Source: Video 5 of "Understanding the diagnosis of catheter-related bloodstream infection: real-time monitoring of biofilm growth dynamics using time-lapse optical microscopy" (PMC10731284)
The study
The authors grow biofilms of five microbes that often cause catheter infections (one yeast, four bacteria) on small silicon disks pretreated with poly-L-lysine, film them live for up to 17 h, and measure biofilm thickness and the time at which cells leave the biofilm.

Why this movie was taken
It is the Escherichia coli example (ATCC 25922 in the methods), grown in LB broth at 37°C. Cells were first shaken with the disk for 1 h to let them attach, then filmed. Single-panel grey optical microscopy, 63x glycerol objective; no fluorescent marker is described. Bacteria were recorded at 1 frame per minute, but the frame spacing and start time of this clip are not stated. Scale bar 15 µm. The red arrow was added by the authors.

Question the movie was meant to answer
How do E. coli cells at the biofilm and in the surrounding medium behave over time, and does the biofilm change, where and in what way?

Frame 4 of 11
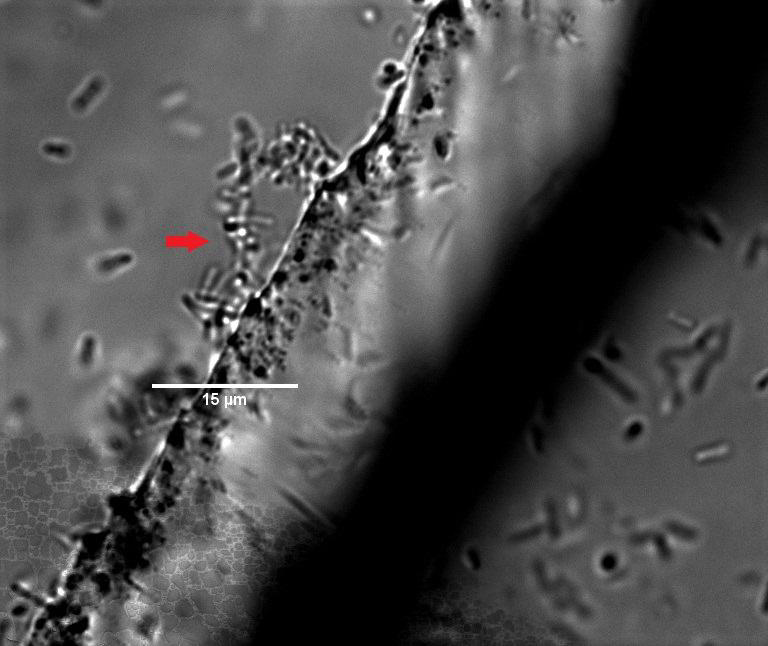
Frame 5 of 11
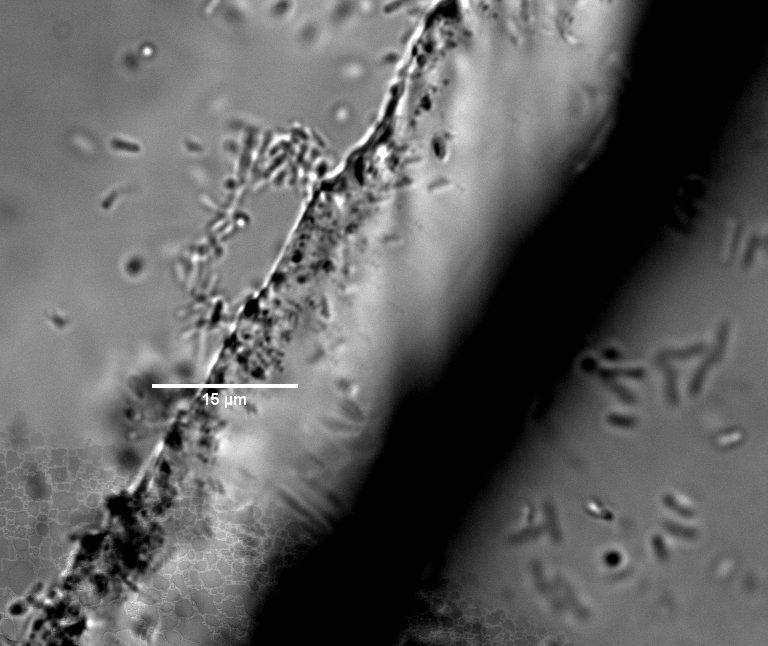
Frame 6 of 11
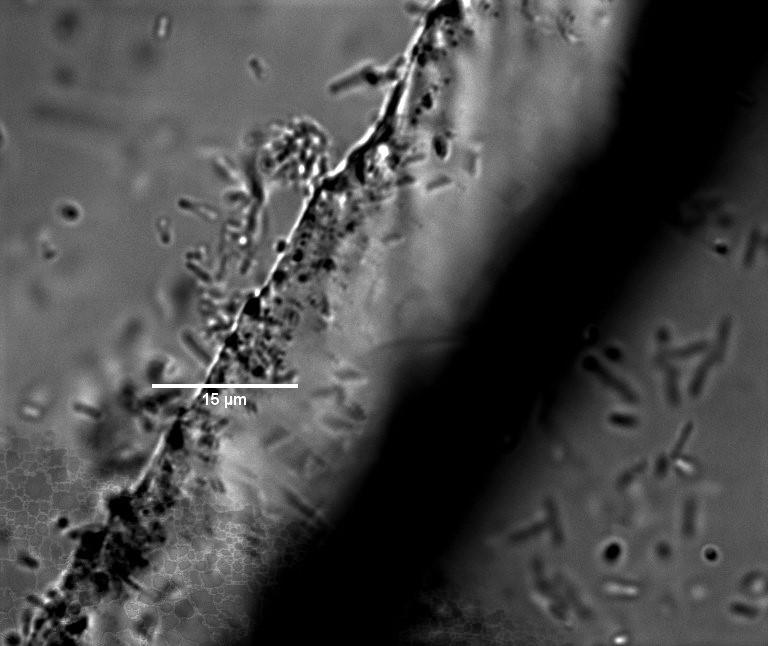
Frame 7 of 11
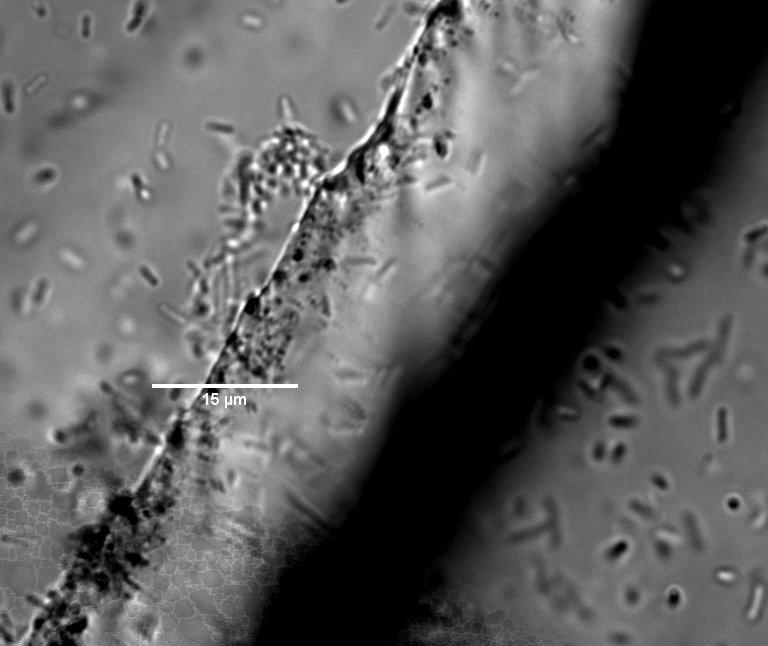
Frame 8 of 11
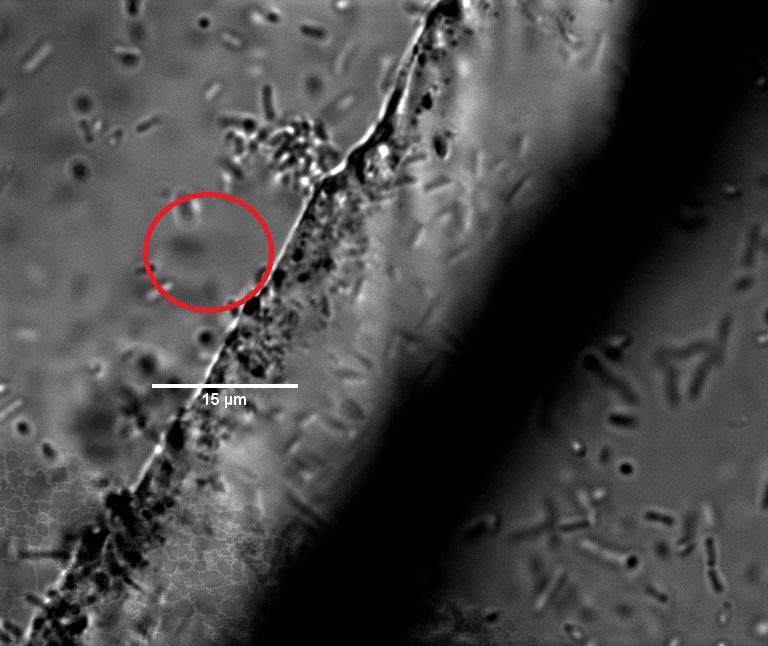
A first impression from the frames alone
A bending bridge of cells, held at both ends, is lost as a unit along with its lower anchor. Seen: a chain one to three cells wide spans a cell-poor gap, swings outward by frame 5 and partly back by frame 6, thins and splays by frame 7, and is absent in frame 8 together with its lower tuft, while the knot remains. Known: E. coli aggregates can be held together by curli, fimbriae, cellulose and other matrix. Inference: the strand is a compliant cell-matrix tether that carries load, and the biofilm failed at an anchor rather than by cells leaving one at a time. The background speaks only of cells leaving, not of a deformable bridge that precedes the loss.

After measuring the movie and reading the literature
A bridge of bacteria is lost from biofilm
In one film, a loose arch of E. coli cells standing off the disk edge changes outline over several images and is then gone, with most of the clump at one foot, but the images are probably about six minutes apart, so they cannot show whether it broke off in one piece; the paper itself pictures this loss as its example of cells leaving.

What cannot be tested comes first. The claim that a load-bearing tether failed at its anchor needs the order of release, cells followed through the bend, a force, and a matrix or adhesin test. None can be had from this file, which holds one event in one E. coli movie.

The visible part is mostly right. After drift correction, cell texture over the middle of the gap lies 2.5-3.5 µm from the disk edge in frame 4, about 6.4 µm in frame 5 and 3.5-5.4 µm in frame 6. With identical pixels used in every frame, the bridge is 0.58, 0.36, 0.58 and 0.62 filled in frames 4-7, then 0.10 and 0.13 in frames 8-9. This drop holds at four thresholds, while the knot stays near 0.9 and the substrate is unchanged.

Several measurements go against the wording 'as a unit along with its lower anchor'. The tuft falls only from 0.70 to 0.37, with texture above free medium remaining. At the strictest threshold it declines gradually from frame 1, and an unmasked version, contaminated by the red circle, showed no drop at frame 8. A stub beside the knot is still 0.46 filled in frame 8, so the strand also parted near its upper end, and no detached strand is seen. Nor can the 'swing' be called bending: the bridge correlates between frames at 0.06-0.26, the same as after it has gone, against 0.82-0.96 for the substrate. Turnover of cells would look the same.

Figure 2B shows this field at 1, 1.3 and 1.7 h, matching frames 1, 4 and 8 by eye, so movie frames are probably about 6 minutes apart. Release as one piece, several clumps, or many single cells all fit. A strand out of focus is less likely, since it does not return.

The best reading is ordinary detachment of a loosely bound overhanging cluster. The authors report it so: small aggregates detached, with single cells released in some areas, and their arrows mark this site. They do not discuss the arch or its change of shape in the passages read. Figures 1 and 2 and the supplementary image were all viewed. A projecting cluster is lost while neighbours stay in 2 of 4 other movies; a two-ended bridge is seen in none of them.

The nearest mechanical result opened is PMC4997318, where streamers in creeping flow fail by necking away from walls. What is left here is one arch-shaped cluster without imposed flow, with no mechanism shown. The original one-minute series could show the order of release.

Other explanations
1. One-piece loss by lower-anchor failure (first reader), about 15%. For: bridge and much of the tuft drop in the same interval. Against: stub left on the knot, residual tuft, gradual tuft decline at the strict threshold, no free strand seen. Needs frames at 1 min or faster; not available.
2. Mostly single-cell leaving inside the unseen interval, about 30%. For: splayed rods in frames 6-7; medium texture 0.23, 0.30, 0.37, 0.43 in frames 7-10 (0.20 in frame 11 goes against); the paper reports single-cell release. Against: bridge occupancy did not fall from frame 6 to 7 (0.58, 0.62).
3. Strand swung out of the focal plane, about 10%. For: single plane; blurred dark body in the frame 8 circle. Against: no return in frames 9-11. No z-stack.
4. Global focus change or drift, under 3%; against it, checks.
5. Apparent bending is turnover of different cells, not deflection of one strand: not excluded; frame-to-frame correlation is at chance.
These overlap and are not meant to sum to 100%.

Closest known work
PMC10731284 (opened): same event, reported as detachment of aggregates and single cells; no mechanics.
Nearest mechanical result, PMC4997318 (opened, passages): floc-mediated bacterial streamers in creeping flow deform and fail by localized necking far from walls. Same: a compliant cell-matrix strand that fails. Different: controlled flow, bead tracking, failure away from the walls.
PMC9544383 (opened, passages): simulated biofilm deformation, partial recovery, erosion and sloughing under flow.
PMC4538384 (opened with keywords, returned only references; abstract read in search): streamers from flocs within seconds under flow.
PMC11735801, PMC4807362 (search abstracts only, not opened): streamers in B. subtilis; aggregates in biofilm formation.
Left as new: only that one E. coli cluster without imposed flow had an arch shape before it was lost; no new mechanism is shown.

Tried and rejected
Connected-component tracing was unstable with threshold and corrupted by the red circle in frame 8. First masked analysis used a different usable area in frame 8 than in other frames; repeated with one shared mask and four thresholds, which kept the bridge loss but weakened the tuft loss. Raw frame differences reflect two display scalings (frames 1, 4, 6, 8 darker) and were not used. Following the strand by correlation failed. Figure-to-frame matching is by eye.

